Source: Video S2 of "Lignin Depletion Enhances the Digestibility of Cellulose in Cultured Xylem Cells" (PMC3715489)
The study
The authors culture Zinnia elegans leaf mesophyll cells that differentiate into single xylem cells (tracheary elements) with thick, lignified secondary walls. They alter the lignin content chemically and use microscopy to study how the enzyme cellulase acts on wall cellulose.

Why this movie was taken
To follow wall cellulose in individual cells over time. Both cells were pretreated with hot acidified sodium chlorite (ASC), an oxidative treatment used to remove lignin. Left: cell in buffer only ("no cellulase"). Right: cell with a purified Trichoderma viride endoglucanase ("+ cellulase"), at 50°C, pH 5.0. No dye is used: this is polarized light microscopy (40X oil objective), in which birefringent cellulose in the secondary wall thickenings appears as bright bands. Brightness also depends on a cell's orientation, so the two cells' absolute intensities are not directly comparable. One image every 15 min for 6 h; the printed clock (h:min) runs from 00:00 to 06:00. The exact moment of enzyme addition relative to 00:00 is not stated. Scale bar 20 µm.

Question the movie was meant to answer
How does the polarized light signal of each cell behave over time, with and without cellulase?

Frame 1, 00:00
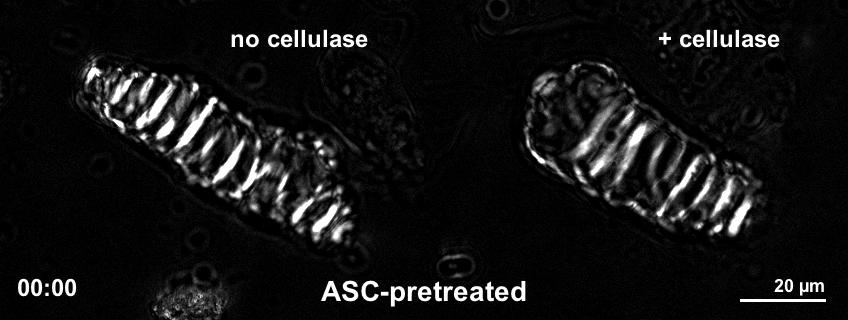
Each of these cells is a single tracheary element, a mesophyll cell that has become a water conduit. In xylem, such cells lay down cellulose microfibrils in hoops beneath the primary wall, guided by cortical microtubules, then lignify them and die, leaving a hollow tube braced against collapse under tension. Microfibrils packed in parallel make the hoops birefringent, so the signal reports ordered cellulose, not lignin or total wall mass.

Lignin normally coats the microfibrils and restricts enzyme access. ASC should have removed much of it, though this frame cannot show how much. The endoglucanase cuts β-1,4-glucan chains internally, generally most easily where they are less ordered; the experiment asks whether that alone can dismantle the aligned cellulose. The buffer-only cell controls for heat and pH. It appears to lie in a separately recorded field, so it cannot report focus or drift in the enzyme field.

At 00:00 both walls keep their architecture: strong transverse bands cross each cell, separated by dark gaps where only thin primary wall probably remains, so the delignifying treatment has not abolished cellulose order. In the enzyme-treated cell, bands are sharp along most of the body but faint and sparse at the blunt end. That unevenness probably reflects local band orientation, focus or thickening; a single frame cannot attribute it to digestion, and enzyme may already be present.

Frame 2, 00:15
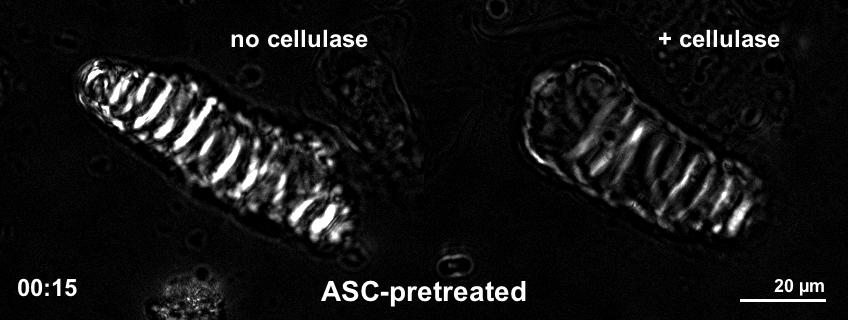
The enzyme-treated wall is already losing ordered cellulose. Within 15 minutes nearly all its hoops dim and their bright parts narrow, so that hoop contrast falls by roughly 45%, while the buffer-only cell's hoops stay as strong as before, which argues against heat or pH alone as the cause. A focus change in this one cell could contribute, but its hoops and outline remain recognisably sharp.

The loss runs along the whole body rather than advancing from one end, so the endoglucanase probably reaches many hoops at once, through a wall opened by delignification. The brightest hoops keep a bright core. Their centres were saturated at 00:00, so part of their loss is hidden and they need not be more resistant; they may simply have begun with more aligned cellulose.

Hoop spacing and cell outline hold, so the scaffold has not collapsed. Internal cuts could be releasing glucan or merely loosening and disordering microfibrils; birefringence cannot separate these. In polarized light, brightness often falls more steeply than retardance, so the dimming need not equal the fraction of cellulose removed.

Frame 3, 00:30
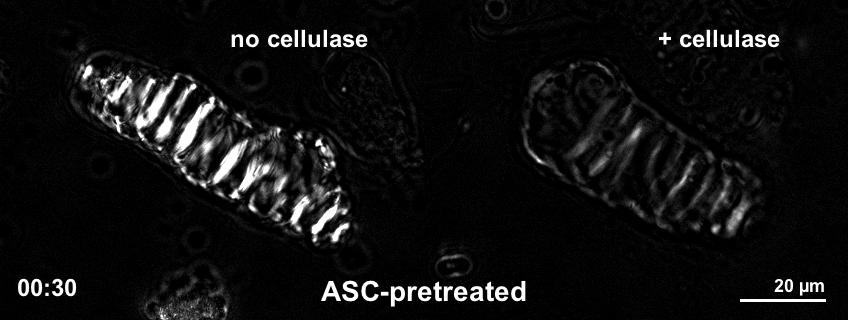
The endoglucanase keeps eroding cellulose order along the whole treated wall, and the brightest hoops are no longer spared: the bright cores seen at 00:15, including the broad hoop at the narrower end, have faded to grey. Those regions were therefore not fully protected. They probably just held more aligned cellulose, so an equivalent loss left them brighter.

Each hoop fades in place, keeping its position, slant and most of its length. That matches cuts spread throughout the thickening better than digestion progressing from hoop ends. Since the fine details stay recognisable, defocus is an unlikely main cause. What remains could be less accessible, more crystalline cellulose, but the signal cannot distinguish thinning from loosening of the bundles.

The buffer-only cell still has intense hoops, though its outline and band pattern shift. The particles and the faint cell beside it change in the same frame, so its field has changed focus rather than the cell having rolled or its wall having remodelled. It supports retained cellulose order, but its hoop-by-hoop brightness is not a clean baseline here.

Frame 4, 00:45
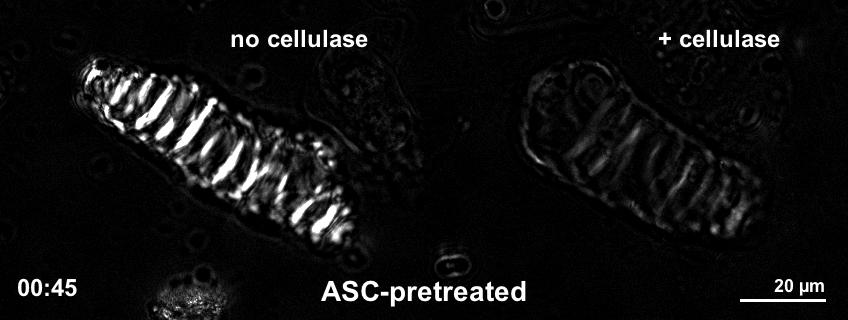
The endoglucanase keeps removing cellulose order from the treated wall. The step looks smaller than the first ones only because less signal is left: the hoops lose a little over a third of their remaining contrast, against somewhat over 40% in each of the two earlier intervals, and the narrower end fades by about the same fraction as mid-body. A nearly constant fractional loss is what cuts at many sites in one fairly uniform pool of cellulose would give, so nothing here yet requires a separate, resistant crystalline class. A slight slowing could still mean that the most accessible glucan went first; in delignified straw, hydrolysis slows simply with how much cellulose has already been digested (PMC4727270).

The hoops keep their spacing and slant, so the residual wall still holds its pattern; remaining cellulose, hemicellulose or leftover lignin may support it.

In the buffer-only cell, the hoops return to the pattern they had at 00:00, hoop by hoop, and the neighbouring particles recover with them. The excursion at 00:30 was therefore a passing focus change, and another 15 minutes of heat and acid have cost this wall no visible cellulose order.

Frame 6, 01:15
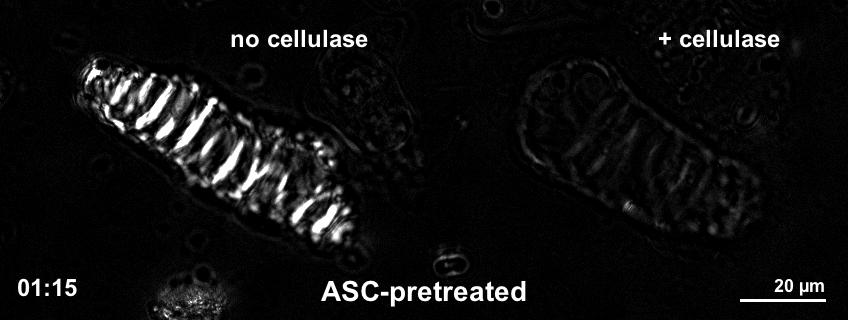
The endoglucanase is still removing cellulose order from the treated wall, without a plateau. Nearly every hoop fades further by 01:15, including the patches at the narrower end, and hoop contrast roughly halves in these 30 minutes, to about a tenth of its value at 00:00. The grey remnant seen at 00:45 is therefore not a fully resistant core: it goes at nearly the same fractional rate as the cellulose before it, about a third per 15 minutes. Several hoops now show only as short middle segments, probably because their weaker parts have dropped below detection rather than because digestion is moving inward from the ends.

The side walls fade less than the hoops, and hoop spacing barely changes, so the cell keeps its shape. Some of that edge signal may be refraction rather than cellulose. The bright spot that appears at the cell margin at 01:00 and then dims is probably a particle, as a dead wall cannot make cellulose.

The buffer-only cell is essentially unchanged, hoop by hoop, making it a cleaner baseline here than earlier and strengthening the case for enzyme action.

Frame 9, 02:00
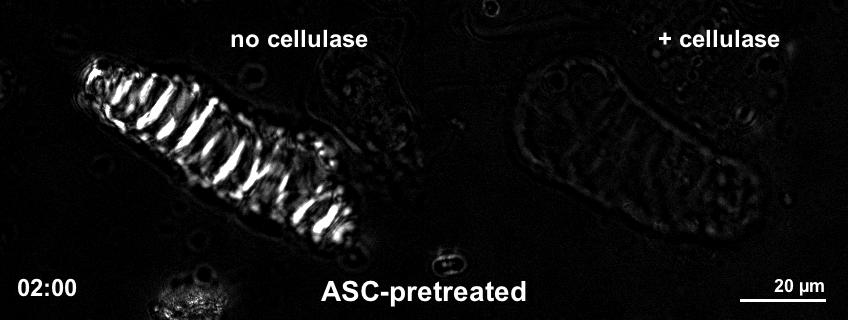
By 02:00 the endoglucanase has reduced the treated cell's hoops to about 4% of their starting contrast. They fade at every step from 01:15 to 02:00, losing a quarter to 30% of what is left each 15 minutes, so the apparent levelling-off is mostly a matter of how little signal remains. Faint hoops still cross the body and a few brighter speckles persist toward the narrower end. The fractional loss is somewhat slower than at the start, which could reflect harder-to-reach cellulose, fewer active enzymes or a small constant background; the movie cannot choose between them.

The cell still keeps its length and rounded ends, so losing hoop order has not collapsed it. Nothing pulls on this wall in buffer, unlike xylem under tension, so even a weakened shell of primary wall and residual matrix polymers could hold its shape. Its outline now resembles the faint edges of nearby debris, so much of the remaining signal could be refraction.

The buffer-only cell keeps its hoops unchanged, so two hours of heat and acid alone do not erase cellulose order.

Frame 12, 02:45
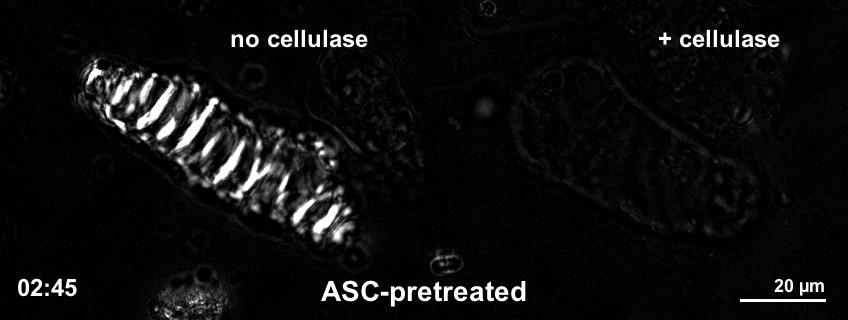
The endoglucanase is still eroding the last ordered cellulose in the treated wall. Its hoop traces, already only a few percent of their starting contrast at 02:00, lose about half of that by 02:45, with no abrupt step. A curved hoop at mid-body and weaker lines beside it can still be made out, so neither digestion nor detection has quite reached its end, and some endoglucanase probably remains active on the residue.

In other systems, purified Trichoderma endoglucanases show little activity on highly crystalline cellulose, which cellobiohydrolases digest better, but they are active on less crystalline fibrous cellulose (PMC2936879). Such extensive signal loss may therefore mean that these microfibrils are unusually accessible after ASC, or that cuts disorder and loosen them without dissolving all the glucan.

The treated cell keeps its outline and rounded ends, so an unstressed shell persists. The blurred spot beside it at 02:45 is probably an out-of-focus particle, not released wall. The buffer-only cell's hoops are unchanged.

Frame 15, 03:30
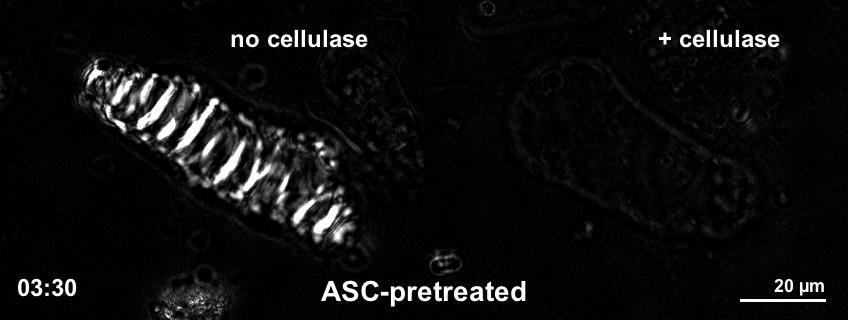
The endoglucanase brings the treated wall close to the end of what birefringence can report. Between 02:45 and 03:30 its remaining hoop traces fade further, to roughly 1% of their starting contrast, and by 03:30 only the curved hoop at mid-body can still be guessed at. Order is therefore still being lost in the third hour, though each step is now hardly larger than frame-to-frame variation. The very slow pace could mean little accessible cellulose is left, that the enzyme is losing activity after hours at 50°C, or that it is cutting glucan already too disordered to give a signal. These frames cannot separate those options.

The cell's outline and rounded ends persist without shrinking or breaking. The shell therefore holds together in still buffer with almost no detectable hoop order, probably through primary wall and residual matrix polymers.

The blurred spot beside the treated cell is gone by 03:00, supporting a drifting particle; the new speck below the cell is probably debris too, since no wall piece is seen detaching. The buffer-only cell keeps its hoops unchanged, so its ordered cellulose remains stable under these conditions.

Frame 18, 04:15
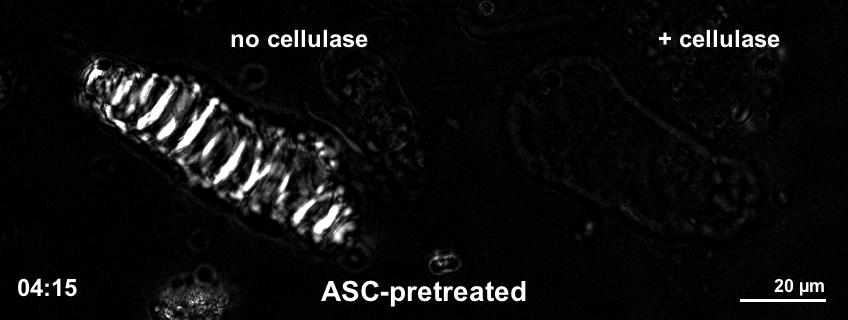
The treated wall loses its last recognisable hoop between 03:30 and 04:15. The mid-body arc is barely visible at 04:00 and hard to tell from texture at 04:15, so any endoglucanase still working acts at or below what birefringence can detect.

The treated cell's outline persists after the hoops have gone, fading by only about 5% in this interval. That fits an edge signal coming mostly from refraction, or from a thin primary wall whose polymers the enzyme reaches or cuts poorly, rather than from the same aligned cellulose that made up the hoops. Its length and rounded ends hold, so the residual shell is still not falling apart in unstirred buffer.

The buffer-only cell keeps its hoops, band for band, after more than four hours of heat and acid. It appears to lie in a separately recorded field, so it cannot vouch for focus or illumination around the treated cell; the particles beside the treated cell do, since they stay about as bright and sharp while its wall is dark.

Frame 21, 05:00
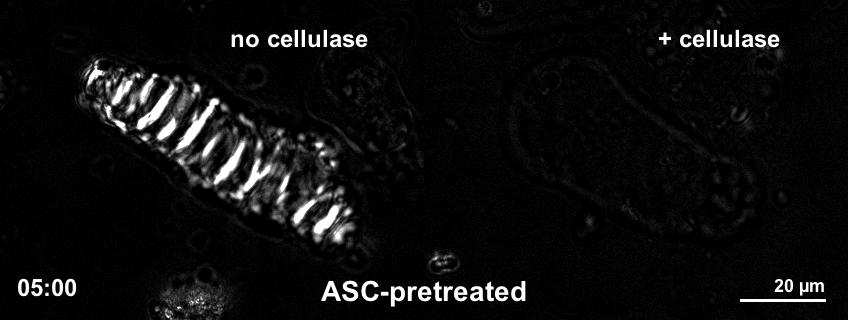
Neither wall visibly changes its cellulose order between 04:15 and 05:00. The enzyme-treated cell shows no hoop pattern that can be made out by eye. Its side walls and the mottling at its narrower end are about 5% fainter by 05:00. That is near the flicker between frames, but it continues a slow decline of both since 02:45 that the particles beside the cell do not share, so a little order may still be leaving the residual shell; a slow focus change could do the same.

The shell has kept its length and rounded ends long after its hoops fell to a few percent of their starting contrast. Whatever holds it together therefore does not depend on detectable hoop order. Randomly oriented or very thin cellulose in the primary wall could contribute without giving much birefringence, so a dark wall is not necessarily a cellulose-free one.

The buffer-only cell keeps every hoop in place and about equally bright after five hours. Heat and acid therefore remain insufficient to disorder its cellulose, although with one cell per condition, cell-to-cell variation is untested.

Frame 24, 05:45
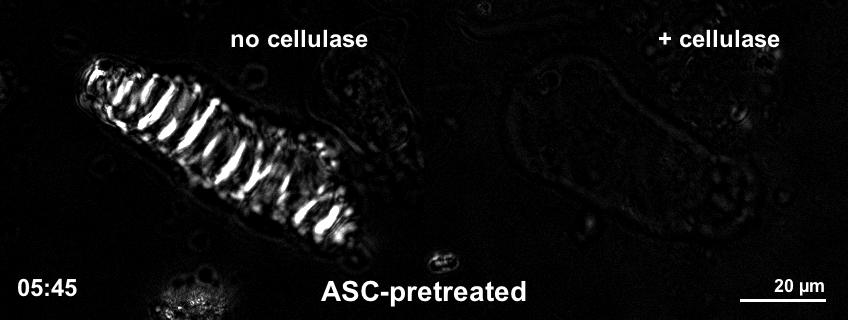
Neither wall visibly changes its cellulose order between 05:00 and 05:45. The enzyme-treated cell still lacks a hoop pattern, and its outline and rounded ends persist. Its edge looks slightly fainter, but so does nearby debris, so this is not evidence of further digestion.

The buffer-only cell keeps its hoops in the same positions and with the same shapes. Its brightest hoops appear saturated, which could hide a small loss of order, but its grey, unsaturated parts are steady too, so any slow loss from heat and acid must be minor.

Nearly all the detectable loss thus fell within the first two hours or so, with little to measure since. That fits endoglucanase acting on readily accessible cellulose, probably because ASC had opened the wall. Both cells received ASC, however, so this pair shows the effect of enzyme on pretreated walls; showing that lignin removal provided the access would need a lignified cell given the same enzyme.

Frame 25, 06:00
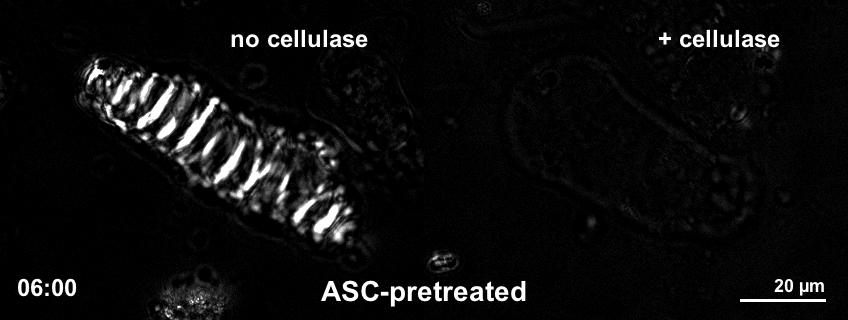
Neither wall visibly changes its cellulose order in the last 15 minutes. The buffer-only cell keeps every hoop, including a forked one at mid-body, with the same shape and position; the slight differences in its fine grey texture are no larger than flicker. Six hours of heat and acid therefore leave its aligned microfibrils largely intact.

The enzyme-treated cell ends as a faint outline with rounded ends and no visible hoops. Its edge does not fade further between 05:45 and 06:00, but over the hours since 02:45 it has lost about a quarter of its signal while neighbouring particles have not. The shell may therefore still be losing a little order, unless focus drifted slowly. It outlasts its last visible hoop by about two hours.

Across the movie, the endoglucanase-treated wall loses its order at a nearly constant fractional rate for the first hour or so, then ever more slowly, without collapsing. Whether its glucan was dissolved or only disordered remains open; measuring released sugars or staining the remaining cellulose could tell these apart.

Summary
Each cell is a dead tracheary element whose secondary wall hoops hold parallel cellulose microfibrils, making them birefringent. Lignin normally limits enzyme access to this cellulose; ASC should have removed much of it from both cells. At 00:00 both walls show strong hoops. With endoglucanase, hoop contrast falls by roughly 45% by 00:15, to about a fifth by 00:45, a tenth by 01:15 and 4% by 02:00. That is a loss of about a third to just under a half of what remains every 15 minutes in the first 75 minutes, slowing gradually afterwards. Traces persist at about 2% at 02:45 and 1% at 03:30, and no hoop can be picked out by 04:15. The hoops fade in place, without collapse, and a faint rounded outline survives. Internal cuts at many sites probably thin or loosen the microfibrils, but birefringence cannot tell dissolved glucan from disordered glucan. The buffer-only cell keeps its hoops for six hours; its shift at 00:30, shared by neighbouring particles and reversed by 00:45, is a focus change. Heat and acid alone therefore do not erase its cellulose order.

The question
With cellulase, the polarized light signal falls quickly, then ever more slowly, and the hoops become undetectable by eye around 04:00. Without cellulase, it stays strong to 06:00. Frames 00:00, 00:45 and 02:00 show the loss; 04:15 and 06:00 show the flat end and the stable control. The movie answers the question clearly for these two cells, because each is compared with its own start. It answers only partly what the loss means: there is one cell per condition, the two fields appear to have been recorded separately, enzyme addition is not timed, bright hoops are saturated and dim ones approach a detection floor. It cannot show that delignification caused the susceptibility, as no lignified cell is included. The study's companion brightfield movie supports that step: with cellulase, untreated cells keep their thickenings for three hours while those of ASC-pretreated cells fade.

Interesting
First, the treated cell keeps its length and rounded ends about two hours after its last visible hoop and four hours after 96% of hoop contrast has gone. Primary wall or matrix polymers probably hold this unstressed shell. Its edge signal still falls by about a quarter between 02:45 and 06:00, so it may not be inert. The persistence is clear, the composition a guess; staining for cellulose, xylan and pectin, plus gentle flow or indentation, would test it.

Second, hoops fade in place, bright and dim alike and at similar fractional rates, with no front moving from either end. Enzyme probably enters along the whole wall. I am fairly confident of the pattern, less of the cause; fluorescently labelled endoglucanase could show where it binds and how deeply it penetrates.

Third, one endoglucanase removes nearly all detectable order, although purified Trichoderma endoglucanases show little activity on highly crystalline cellulose and more on less crystalline fibres (PMC2936879). The nearly constant fractional loss in the first hour needs no separate resistant cellulose. ASC may leave unusually accessible microfibrils, or cuts may only disorder them; the fading relief of thickenings in the companion movie hints that material leaves, but in other cells. Confidence is low, since nonlinear brightness and enzyme inactivation could shape the curve. Calibrated retardance, sugar release, crystallinity measurements and fresh enzyme at 03:00 would help.

